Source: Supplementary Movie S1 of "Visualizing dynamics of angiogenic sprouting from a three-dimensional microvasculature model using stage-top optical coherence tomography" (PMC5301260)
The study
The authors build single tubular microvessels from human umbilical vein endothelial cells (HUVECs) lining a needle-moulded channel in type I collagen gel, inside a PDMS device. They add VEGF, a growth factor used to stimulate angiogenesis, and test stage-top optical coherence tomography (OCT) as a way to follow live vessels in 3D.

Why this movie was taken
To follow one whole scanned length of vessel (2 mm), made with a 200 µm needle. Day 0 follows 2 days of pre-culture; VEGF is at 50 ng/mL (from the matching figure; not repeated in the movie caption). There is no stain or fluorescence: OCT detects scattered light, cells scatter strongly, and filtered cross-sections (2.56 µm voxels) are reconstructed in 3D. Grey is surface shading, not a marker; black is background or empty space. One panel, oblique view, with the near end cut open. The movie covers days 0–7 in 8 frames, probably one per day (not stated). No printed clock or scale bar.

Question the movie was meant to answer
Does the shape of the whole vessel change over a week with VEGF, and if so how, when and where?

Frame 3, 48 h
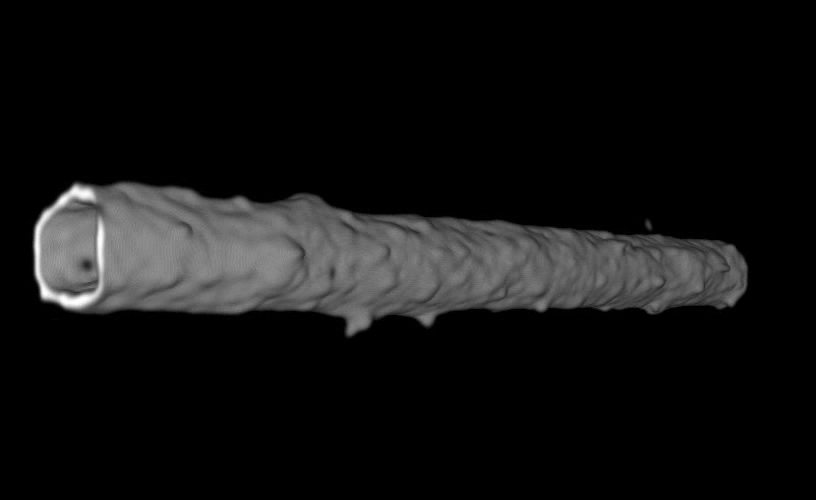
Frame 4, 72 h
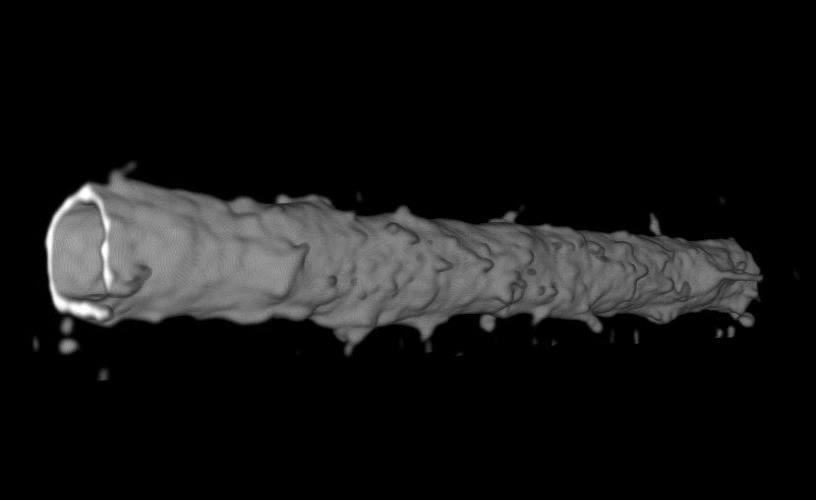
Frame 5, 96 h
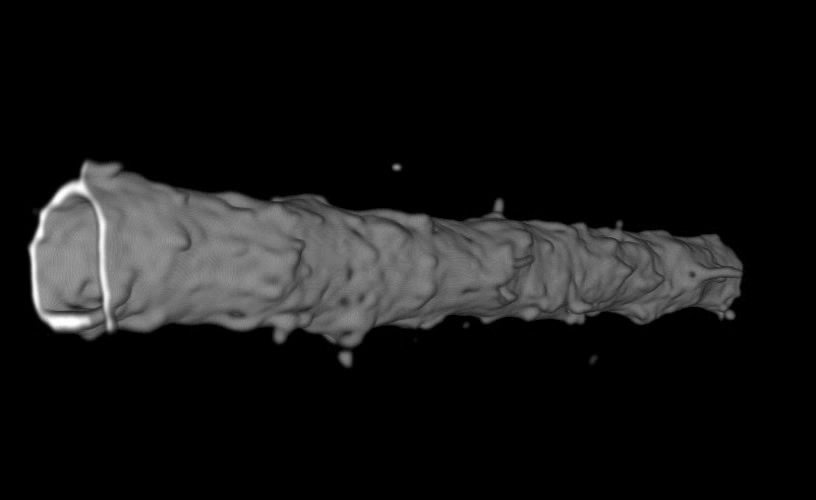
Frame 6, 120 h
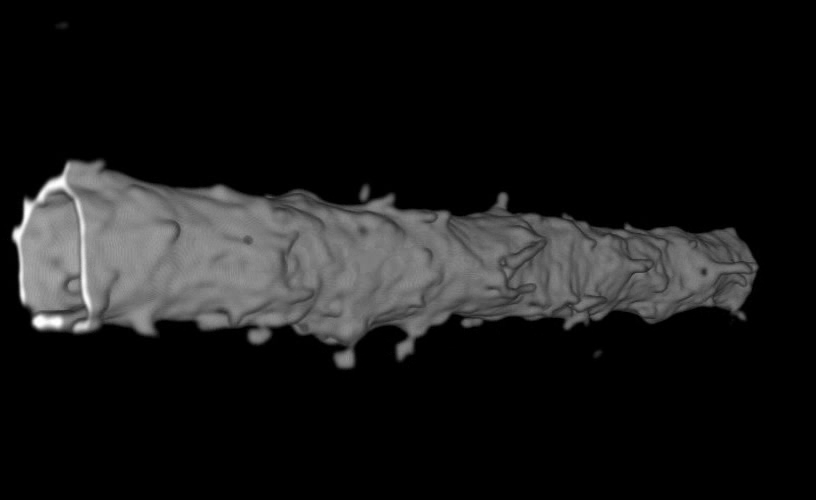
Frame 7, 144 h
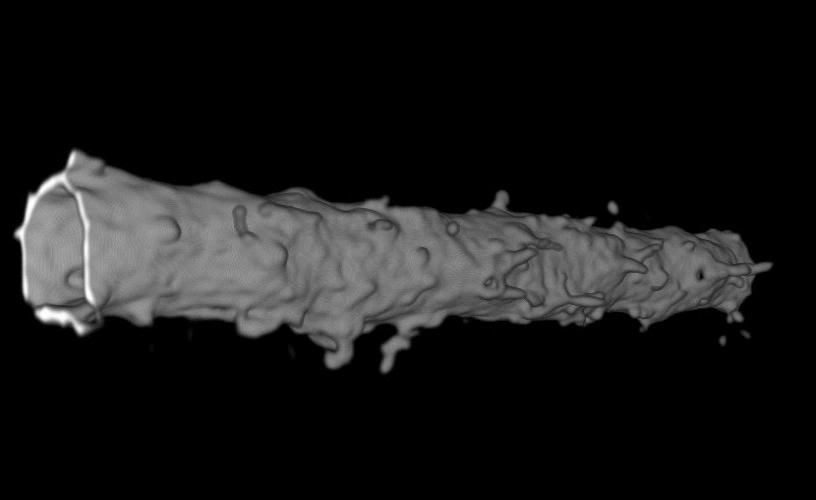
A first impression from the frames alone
The parent tube widens in its own time window, after budding begins and before sprouts elaborate. Seen: buds appear at 24 h with no change in width. The tube then broadens by about 7% at 48 h, 15% at 72 h and 25% at 96 h, reaching about 1.4 times by 168 h. The cut-end opening gains most of its height by 96 h, whereas sprouts thicken and lengthen mainly from 120 h. Inference: calibre growth and sprouting may be partly separate endothelial programmes, for example circumferential spreading or division versus invasion, or the gel may soften once it has been perforated by buds. Known: VEGF can enlarge vessels as well as induce sprouts. The background asks about shape but does not predict this order.

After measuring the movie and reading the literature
Lab-grown vessel widens steadily after one-day lag
In three of three time-lapse movies a lab-grown blood vessel given the growth factor VEGF kept its width for a day and then widened by about a third over the week; the source paper already plots this, and the proposed separate time window for widening before sprouts grow held in only two of three movies, with the opposite order in the third.

VEGF is known both to make vessels sprout and to enlarge them. The first reader suggested that here the parent tube widens in a window of its own, after buds appear and before sprouts grow. That order was found in two of three time-lapses and reversed in the third, and the tests that could settle it (lumen area and sprout volume in the same 200 µm sections, with controls) cannot be run on these renderings.

The widening itself is real. With protrusions stripped away, the main tube's outer width was unchanged at 24 h (0.98) and then rose to 1.06, 1.13, 1.21, 1.25, 1.26 and 1.36 times its start by 168 h, in 12 of 12 bins and at two usable thresholds. About half of the body gain came after 96 h, so there is no closed window. The rim's hull plateaus by 96 h, but its height does not.

Both other time-lapses show lag and widening. In the second 200 µm vessel (S5) protrusions lag the body. In the 120 µm vessel (S4) the sprout tip had made 85% of its advance by 96 h, when the host had gained 13 of an eventual 33%. Protrusion area in the main movie rises, falls and rises again on days with many specks, so it is a weak clock. Buds at 24 h were seen by eye but not by the detector.

The paper already contains the result. Figure 6 plots lumen diameter and volume daily; the 120 and 200 µm groups are flat to day 1 and then climb, while the 300 µm group rises about 5% by day 1. The text says that controls without VEGF do not change significantly and credits proliferation; Figure S2 shows the day-7 control. That argues against plain gel creep. The mechanism is untested: cell density is shown only before VEGF, and no cell-free channel, division block or protease block was shown.

In the paper's 120 µm vessels, sprout length (Figure 5D) and diameter (Figure 6A2), read by eye and scaled to their final values, rise together: 0.47 and 0.45 on day 3, 0.55 and 0.54 on day 4, 0.78 and 0.72 on day 5. Only the three longest sprouts were plotted, by length, so this does not settle 200 µm vessels. It also warns that S4's reversal may not be typical.

In mouse muscle, VEGF enlarges vessels for four days before they split, so early enlargement is known elsewhere. What is left is a weak lead, that starting calibre may shift the balance, resting on one region per movie.

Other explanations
1) Separate calibre and sprout programmes with distinct windows (about 7%). For: in S1 and S5 protrusion area lags body width, and in S5 the sprout tip had 21% of its advance at 96 h when local body width had gained 14 of 37%. Against: in S4 the sprout tip reached 85% of its advance by 96 h while host width had gained 13 of 33%; Fig. 5D and 6A2 rise together in 120 um vessels.
2) Passive gel creep or softening without VEGF as sole cause (about 5%). Against: no-VEGF vessels do not widen. No cell-free channel was shown, and VEGF-induced proteolysis stays open as a mechanism.
3) Rendering or threshold artefact as sole cause (about 3%). For: the wall is a filtered, binarised surface and days 3 and 7 show specks. Against: brightfield shows widening (Fig. 2), raw OCT sections show a larger black lumen (Fig. 3A), two thresholds agree. It may explain part of the S1 day-6 to day-7 jump (1.26 to 1.36) and the uneven sprout area.

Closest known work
Nearest: PMC5301260 (source, opened): same vessels, same widening, plotted daily; only the relative timing is left undiscussed, and that is not supported here. PMC6208885 (opened at passages): in mouse muscle VEGF causes circumferential enlargement over the first 4 days by endothelial proliferation, then splitting by day 7; same: VEGF enlargement precedes new segments; differs: in vivo, splitting rather than sprouting. PMC8044977 (opened at passages): HUVEC needle-moulded collagen vessels, S1P/PMA separate invasion from proliferation; differs: sprout stalk, not parent calibre. PMC9741423 and PMC6510881, opened at passages: VEGF sprouting on chip, no parent-widening time course in the passages seen.

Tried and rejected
Smaller opening (12 px) let sprout bases into the width; replaced by 25 px and 12 bins. Threshold 80 fragmented the body. Convex hull of the bright rim in S4 was contaminated by bright sprouts (frames 6 and 8). The S4 opening-based body and protrusion values fail where the sprout merges with the body; replaced by tip position and local height, where S5 frame 7 (0.93) failed and was ignored. The file srep42426-s7.mov does not exist. Six searches gave no separate report of timing in the results seen.

